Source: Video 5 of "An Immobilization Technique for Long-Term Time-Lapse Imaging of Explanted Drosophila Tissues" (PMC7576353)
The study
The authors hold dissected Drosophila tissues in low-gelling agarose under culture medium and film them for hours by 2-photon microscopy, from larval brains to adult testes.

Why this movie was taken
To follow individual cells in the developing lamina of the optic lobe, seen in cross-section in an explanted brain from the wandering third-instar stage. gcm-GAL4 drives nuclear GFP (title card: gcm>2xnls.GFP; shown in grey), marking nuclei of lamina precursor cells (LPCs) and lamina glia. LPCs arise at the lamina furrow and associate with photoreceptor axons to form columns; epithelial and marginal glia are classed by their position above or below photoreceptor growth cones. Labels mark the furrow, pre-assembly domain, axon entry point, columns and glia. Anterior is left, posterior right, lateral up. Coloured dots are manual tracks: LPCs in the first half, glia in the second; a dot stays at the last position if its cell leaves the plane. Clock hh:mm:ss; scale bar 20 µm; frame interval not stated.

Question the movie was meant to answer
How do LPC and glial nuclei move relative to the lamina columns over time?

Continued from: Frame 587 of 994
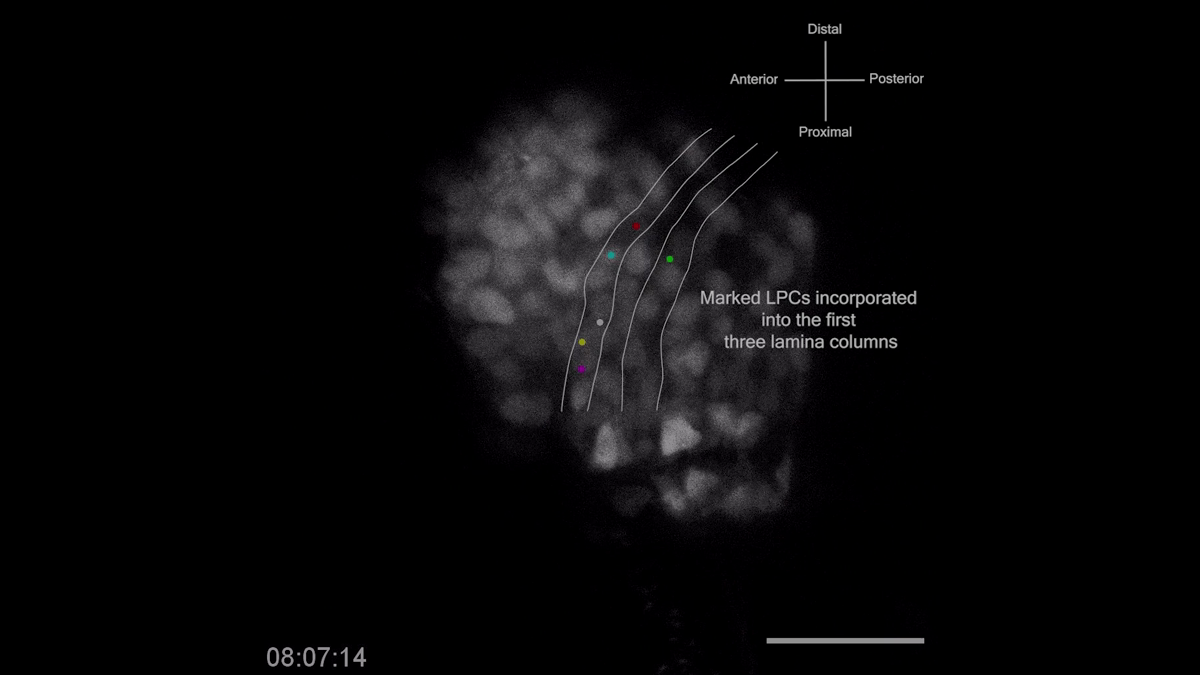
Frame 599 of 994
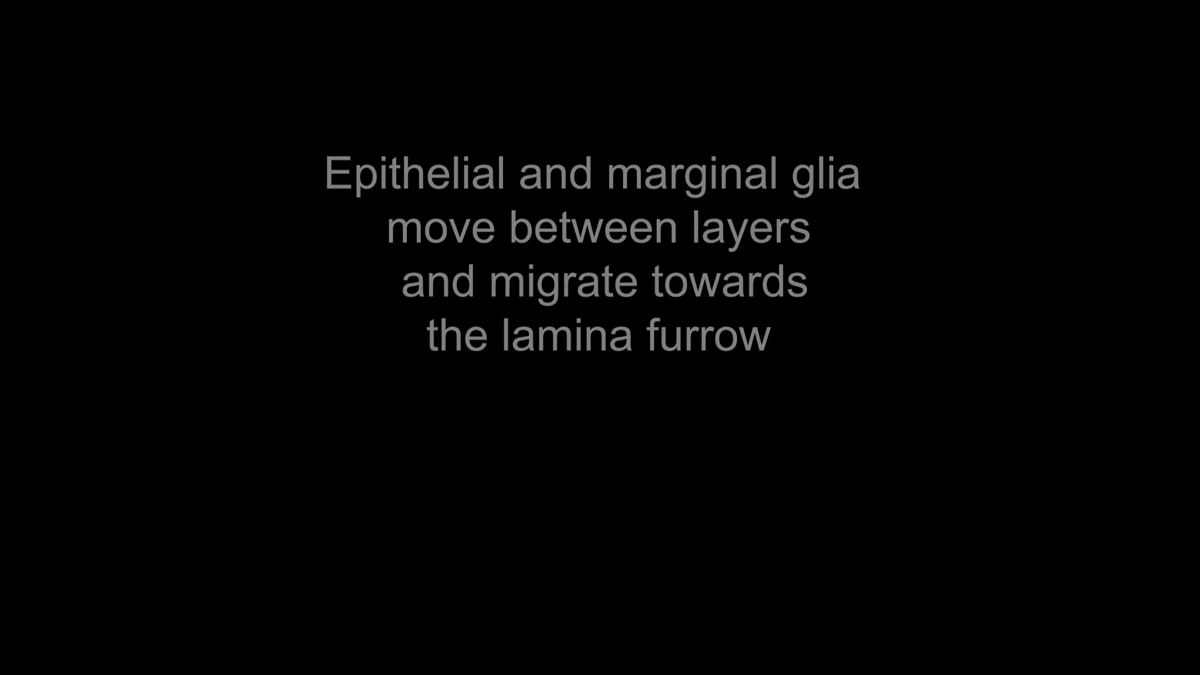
The lamina is out of view, so no glial behaviour can be read yet, but the authors now claim that epithelial and marginal glia switch layers and migrate towards the furrow. If so, my first note's picture of glia settling on either side of the R1–R6 growth cones describes an outcome, not a fixed state at this stage, and a glial nucleus's layer would not reliably predict its final identity.

Migration towards the furrow would make developmental sense: the newest axons arrive there, so the youngest columns need glia beneath them. From other work, lamina glia arise at the dorsal and ventral margins and migrate in; movement within this section would be a further redistribution, perhaps guided by axon-derived cues.

The direction gives a useful test. LPCs and the tissue as a whole shifted posteriorly, so anterior glial movement would oppose that drift. A layer switch requires one continuously visible nucleus to cross the dark band.

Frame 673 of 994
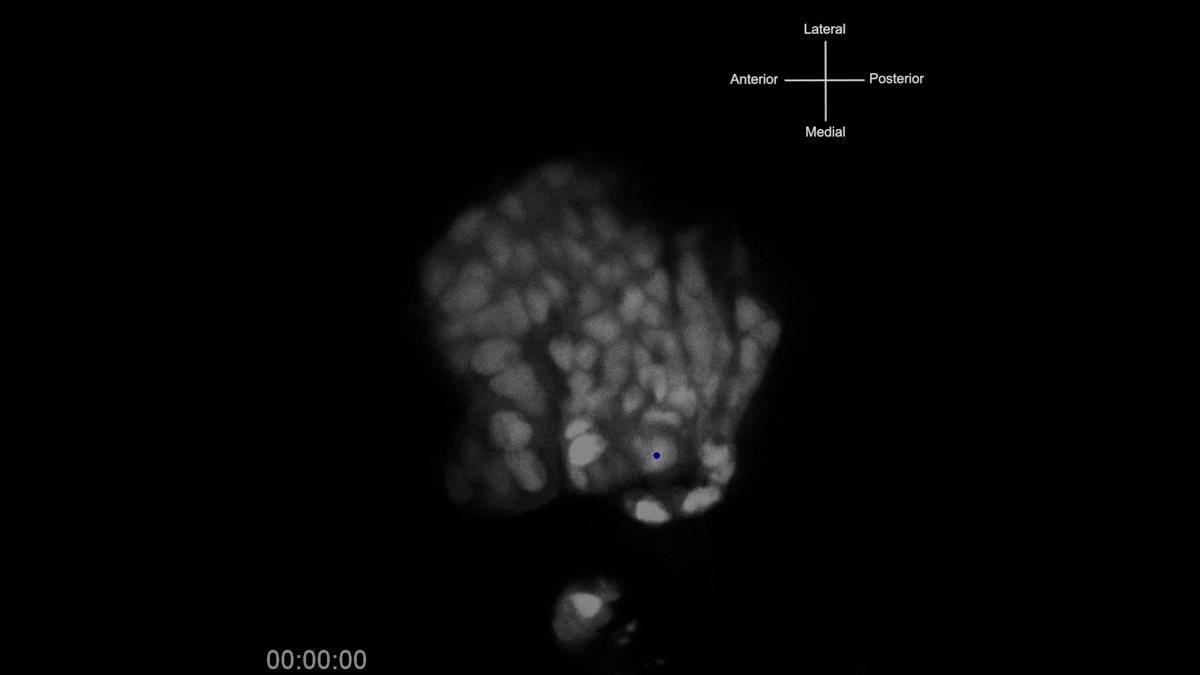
The glial sequence opens at time zero, so no migration has been seen yet. The nuclei are arranged differently from the opening of the LPC sequence, so this is probably another plane or explant, and glial movements here cannot be matched cell by cell to the earlier LPC tracks.

The one tracked glial nucleus lies just proximal to the column nuclei, roughly level with bright nuclei on its anterior and posterior sides, while two more bright nuclei lie deeper. A dark gap between the levels, clearest posteriorly, is probably the unlabelled R1–R6 growth-cone layer. That would start the tracked cell on the epithelial side, with the deeper pair as marginal glia, though the layers are not marked here.

Its nucleus is dimmer and more diffuse than its neighbours, which could mean weaker gcm-GAL4 activity or a position partly outside the plane. If it comes into focus later, that change should not be mistaken for migration.

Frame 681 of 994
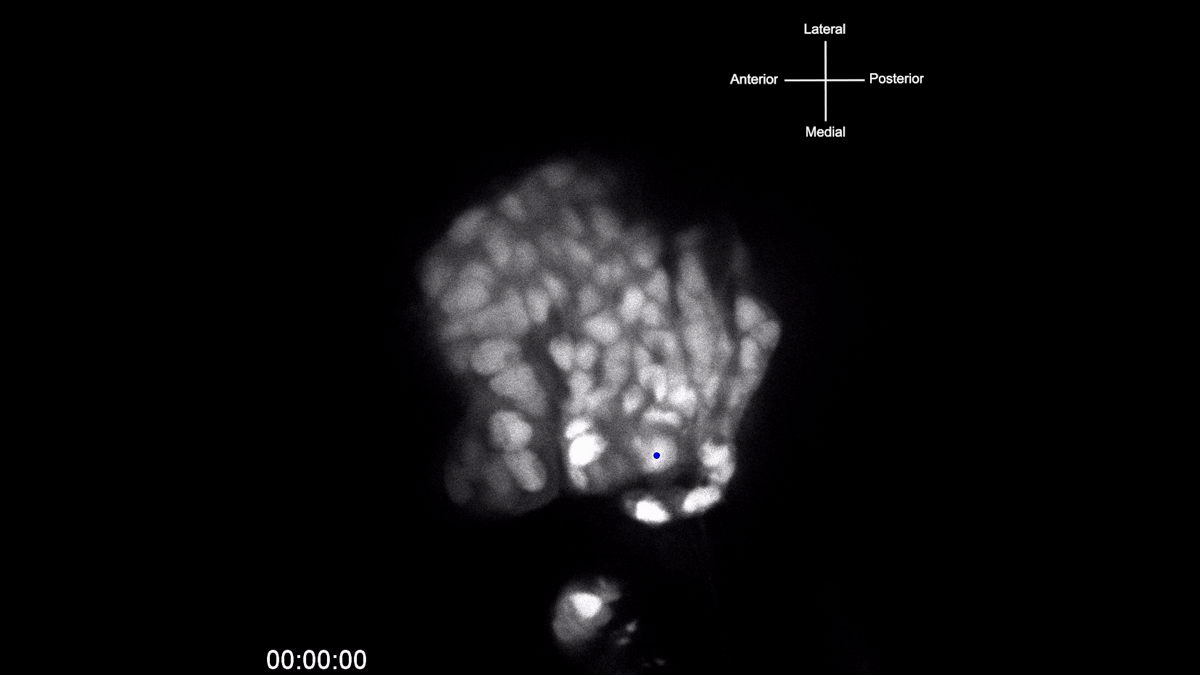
The glia have not moved: the clock is still at zero and every nucleus keeps its place while the picture fades in, so the overall brightening does not report a rise in gcm-GAL4 activity.

At full brightness the tracked nucleus is still dimmer and more diffuse than its glial neighbours, so the fade was not the cause; weaker expression or a position partly out of the plane both remain possible. A flattened nucleus lies just distal to it, between it and the column nuclei, and could be another epithelial glial cell or the proximal end of a column.

Very bright nuclei, probably glia, already sit at the anterior end of this level, beside the dark cleft that probably carries incoming axons. If so, glia already occupy the base of the youngest columns, and the tracked cell would have to move anteriorly toward them to support the claimed migration, or cross the dark gap proximally to switch layers.

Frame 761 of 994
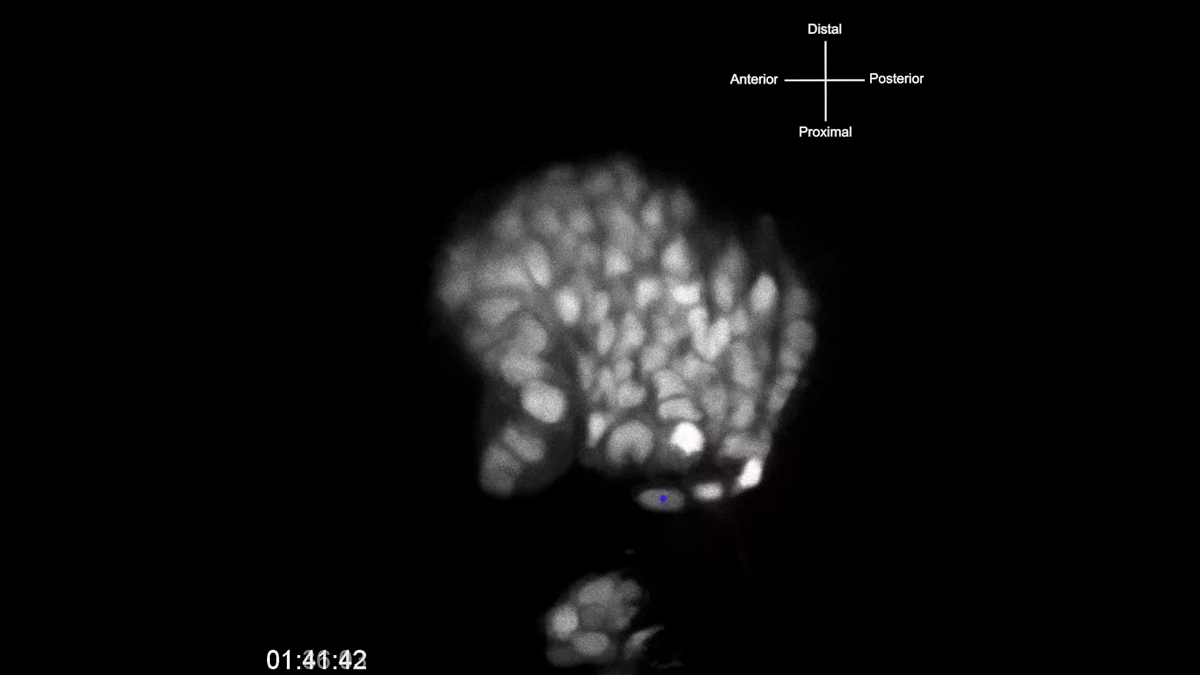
A glial cell apparently switches from the epithelial to the marginal layer, as the authors now label. At 23–28 min its nucleus still lies distal to the dark gap, but a narrow GFP-positive extension with a rounded tip reaches proximally from it, suggesting that the nucleus is squeezing between the probable R1–R6 growth cones. At 34 min it is still above the gap; by 45 min the tracked nucleus is a spindle beneath it, about 5 µm away, and by about 1 h 40 min a smooth, flattened oval that has stayed in that layer. The crossing therefore takes little more than 10 min and then stops. Cytoskeletal forces probably pull a deformable nucleus along a process already laid across the gap, though neither is labelled.

The caution is that the destination was already occupied. One of the two bright marginal nuclei lay there until about 17 min, then gave way to a dim patch just as the extension appeared, most likely because the plane shifted, and the patch persists until the crossing. The track could have passed to that cell. In favour of the switch, no matching nucleus remains above the gap, and the one below is about as bright as the tracked nucleus was just before, unlike either the patch or the earlier bright nucleus.

The nucleus continues to dim while staying sharply outlined, so weaker gcm-GAL4 activity and slow loss from the plane both remain possible. Its main movement is proximal; migration towards the furrow remains untested.

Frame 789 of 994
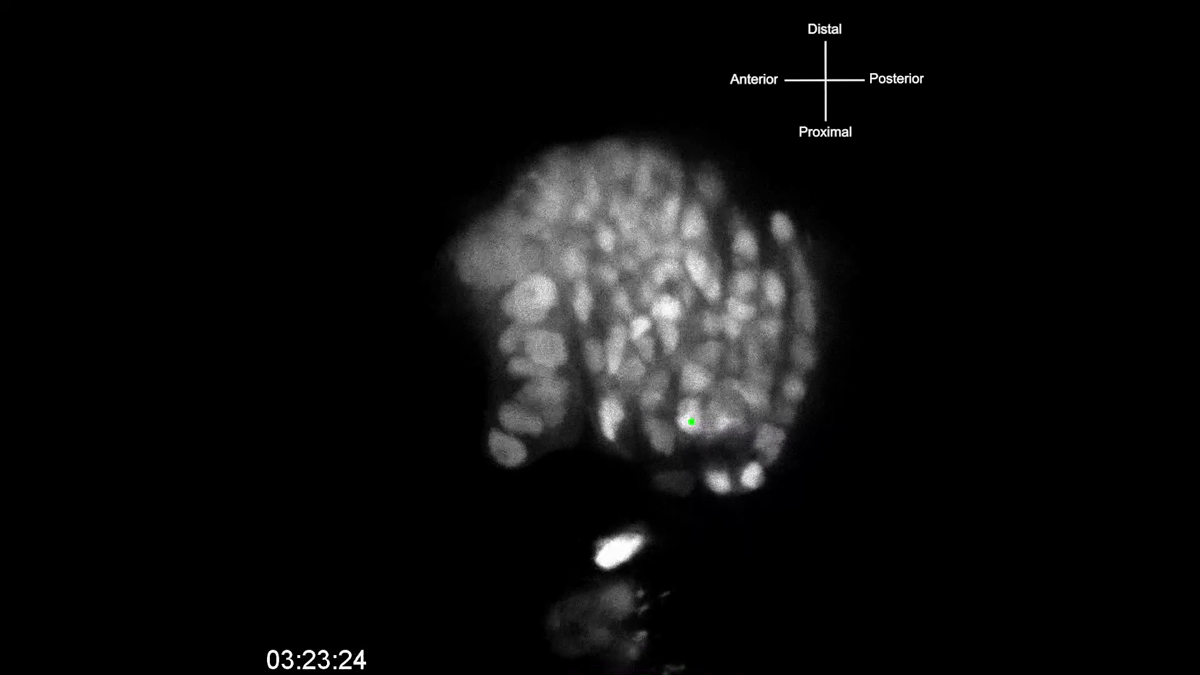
The newly tracked glial cell is still holding its place in the epithelial layer, so neither a second layer switch nor net migration towards the furrow is evident by 3 h 23 min. Its nucleus changes shape more than position: broad at first, it becomes oblique, then narrow and upright by about 2 h 55 min, and later rounds slightly. Its small anterior movement, about 1.5 µm, reverses, and its distal shift of about 2 µm is similar to that of the marginal nuclei below. It is probably being squeezed between neighbours and photoreceptor axons, although at about 2 h 20 min it turns faint and merges with a neighbour before the narrow form appears, so a changing optical section could also alter its outline.

The first tracked glial nucleus stays beneath the dark gap, so its apparent switch has not reversed; its continued fading makes partial loss from the plane more likely.

Nearer the furrow, a very bright, probably glial nucleus appears at the base of the youngest columns by about 2 h 40 min. It could have migrated or drifted into this section, so it does not yet demonstrate anterior migration. A bright elongated nucleus also appears well below the marginal layer, beside the separate group of GFP-positive cells present there since the start. Its position fits lamina wide-field neurons, which the same driver marks as a stream beneath the lamina in companion work, at least as well as glia.

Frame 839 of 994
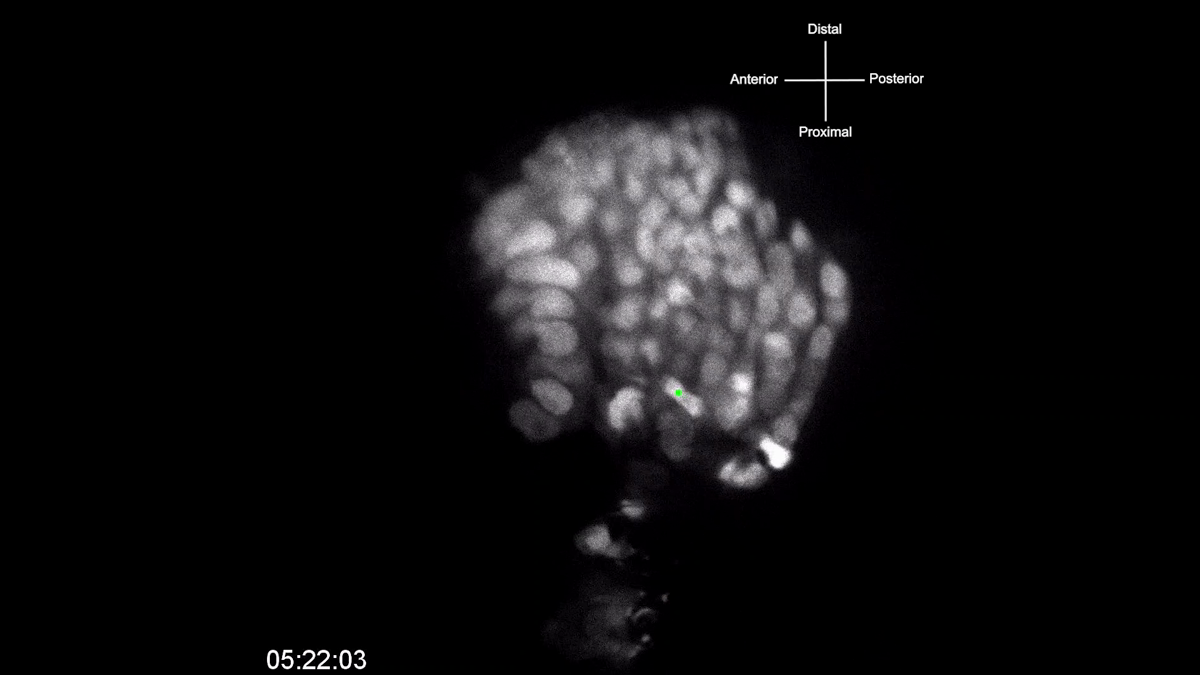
A glial cell in the epithelial layer appears to begin moving towards the furrow, as the authors now label, and its nucleus deforms before it has gone far. By about 5 h its rounded nucleus has become angular. By 5 h 10 min it tapers to a point anteriorly and distally, and by 5 h 22 min it is a narrow rod on that oblique axis. That shape suggests squeezing between LPCs and photoreceptor axons, probably with cytoskeletal forces pulling the nucleus along a leading process, though neither is labelled.

Its net anterior displacement is only about 1.7 µm, nearly all of it in the last 12 min. However, the lamina's borders move about 3–4 µm posteriorly over the interval, so the nucleus first held its place against the drift and then advanced, gaining roughly 4 µm on the surrounding tissue. The narrowing gap to the bright nucleus nearer the furrow is partly due to that neighbour moving posteriorly.

Around 4 h 25 min the tracked nucleus turns dim while bright nuclei appear nearby, two of them only briefly. That suggests a focal shift, making continuity of identity less certain.

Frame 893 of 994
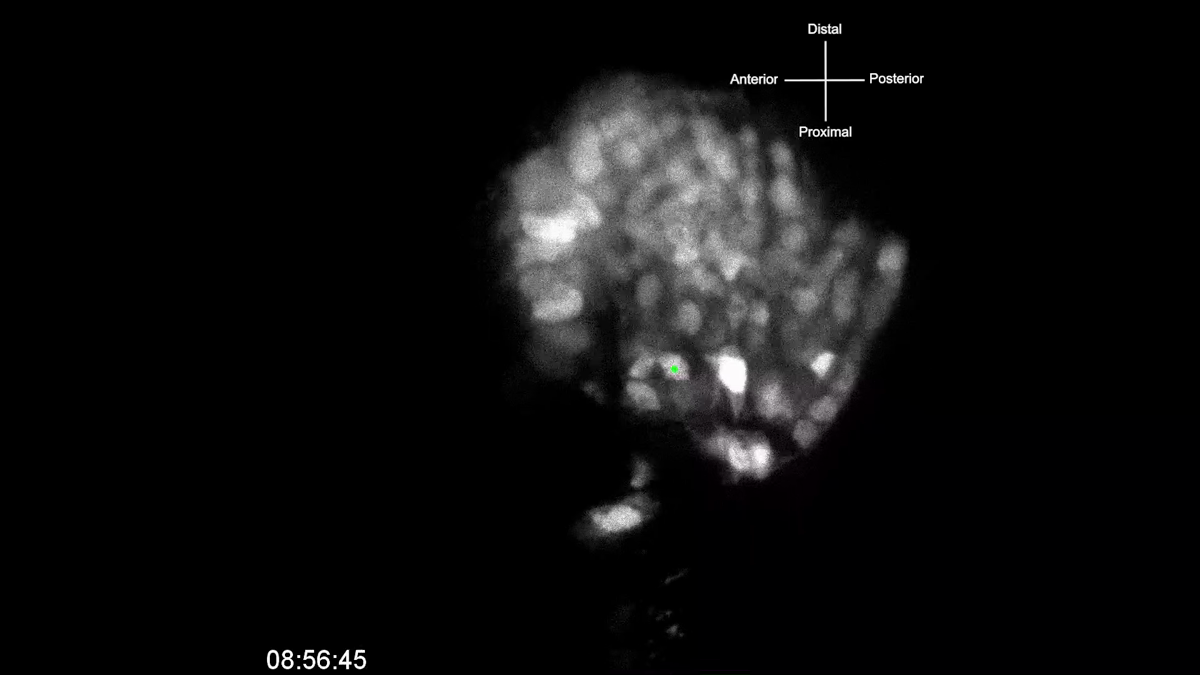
The tracked glial cell completes a short migration towards the furrow and then settles, which strengthens the authors' claim. Between 5 h 22 min and 6 h 35 min its elongated nucleus turns parallel to the layer and advances roughly a nuclear length anteriorly, against the tissue's posterior drift. By 7 h 04 min it is compact and upright, just distal to glia near the cleft. It later shifts posteriorly no faster than the surrounding lamina, so it has probably stopped rather than turned back. Rounding on arrival fits a nucleus released from a tight passage, perhaps held by contact with newly arrived axons.

A faint oblique streak behind it at 6 h 35 min is followed by a very bright nucleus with a tapering proximal extension. This is probably another glial cell, its process made visible by GFP outside the nucleus. It might be crossing between layers, but its entry into this plane was not followed. Reaching across the dark gap shows that such a route is possible, not that the nucleus took it.

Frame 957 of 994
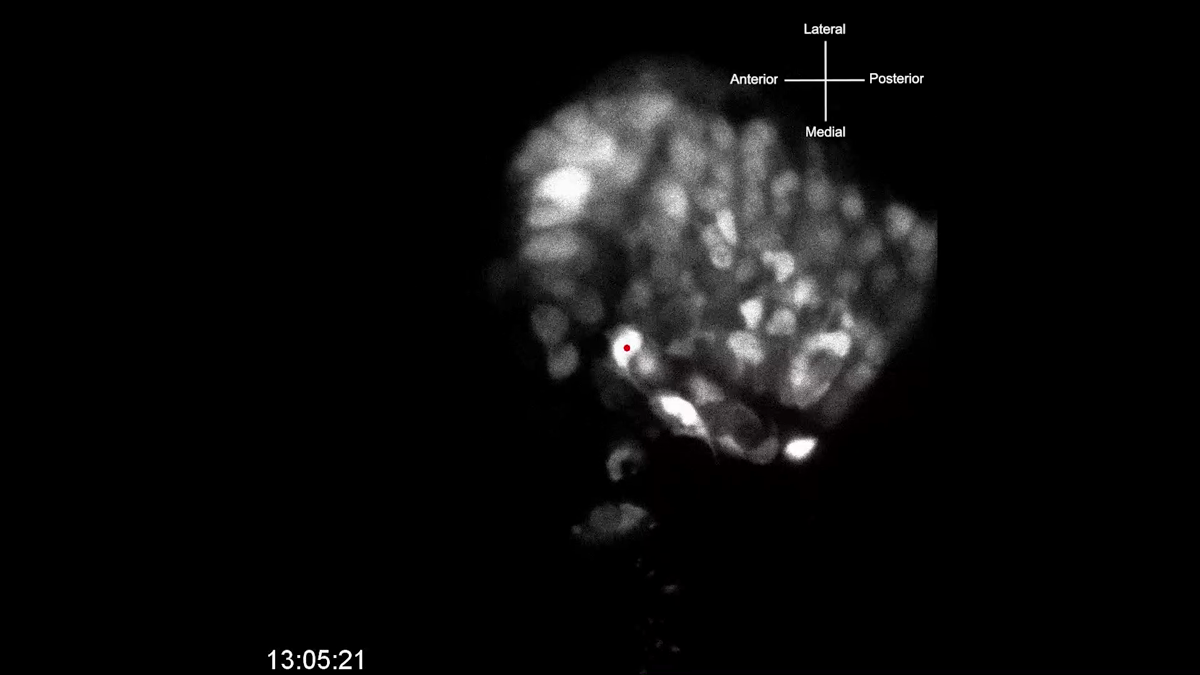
A marginal glial cell switches into the epithelial layer, the reverse of the earlier crossing, while moving towards the furrow. Only a thin curved process is visible at 9 h 36 min; at 9 h 42 min the tapered nucleus enters the plane beneath the dark gap. By about 10 h 20 min a GFP-positive process extends anteriorly and distally, and the nucleus then follows that line, fastest between about 10 h 25 and 11 h 30 min. By 11 h 57 min it has moved about 7 µm anteriorly and 7 µm distally, far more than the surrounding lamina, and it then rounds up beside the cleft. Process first, nucleus after, fits a leading process anchored near newly arriving axons. It may have passed round the anterior end of the growth-cone layer instead of through it.

Identity is fairly secure. The nucleus is followed in small steps, and its starting position is empty by about 11 h 30 min; another elongated nucleus appears there only from about 12 h. A bright nucleus already at the destination touches the tracked one near 11 h 50 min, but by 12 h 15 min two nuclei lie side by side where there was one, so even exchanged labels would leave an added cell.

The glial cell with the proximal process does not clearly cross, so reaching does not ensure switching. Hollow, dark-centred profiles appear from about 9 h 30 min. One in the marginal layer, about 4 µm across, has a bright nucleus flattened against its rim, as if around engulfed material or a vacuole. Small rings among column nuclei could be dying LPCs, since the surplus sixth LPC of each column normally dies by apoptosis [PMC9507125], but late-culture stress is possible.

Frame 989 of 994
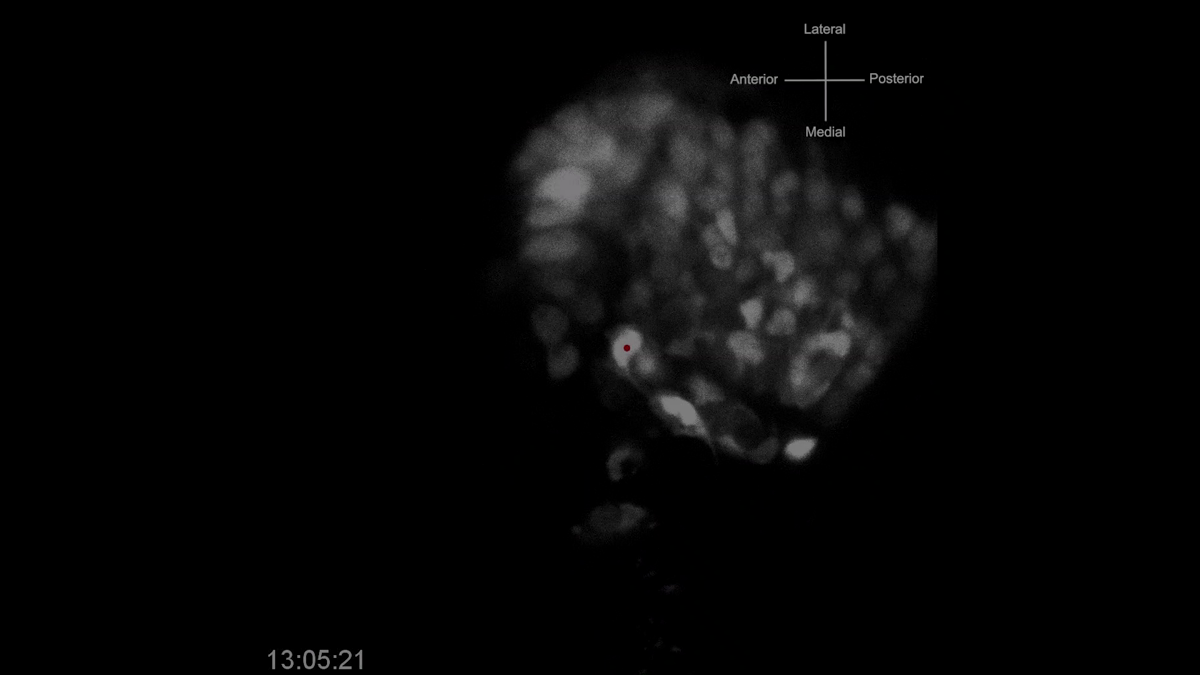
The lamina does not change here: the clock is held at 13 h 05 min and every nucleus keeps its place, so the uniform dimming is a video fade, not loss of gcm-driven GFP or cell death. The tracked glial nucleus ends rounded beside the cleft, but a held image cannot show whether it has settled for good.

Across the movie, LPC nuclei move posteriorly toward and into columns, faster than tissue drift, and the few that could be followed throughout then slow, as expected if axon adhesion holds them; the others were lost from the plane. Some glial nuclei instead move anteriorly towards the furrow, and two apparently cross between layers in opposite directions. Layer position at this stage is therefore probably provisional, letting glia redistribute beneath newly forming columns. The support is uneven: anterior migration and the late marginal-to-epithelial move are the best-followed glial results, the early epithelial-to-marginal switch rests on uncertain identity, and these few LPC tracks only weakly support simultaneous column formation.

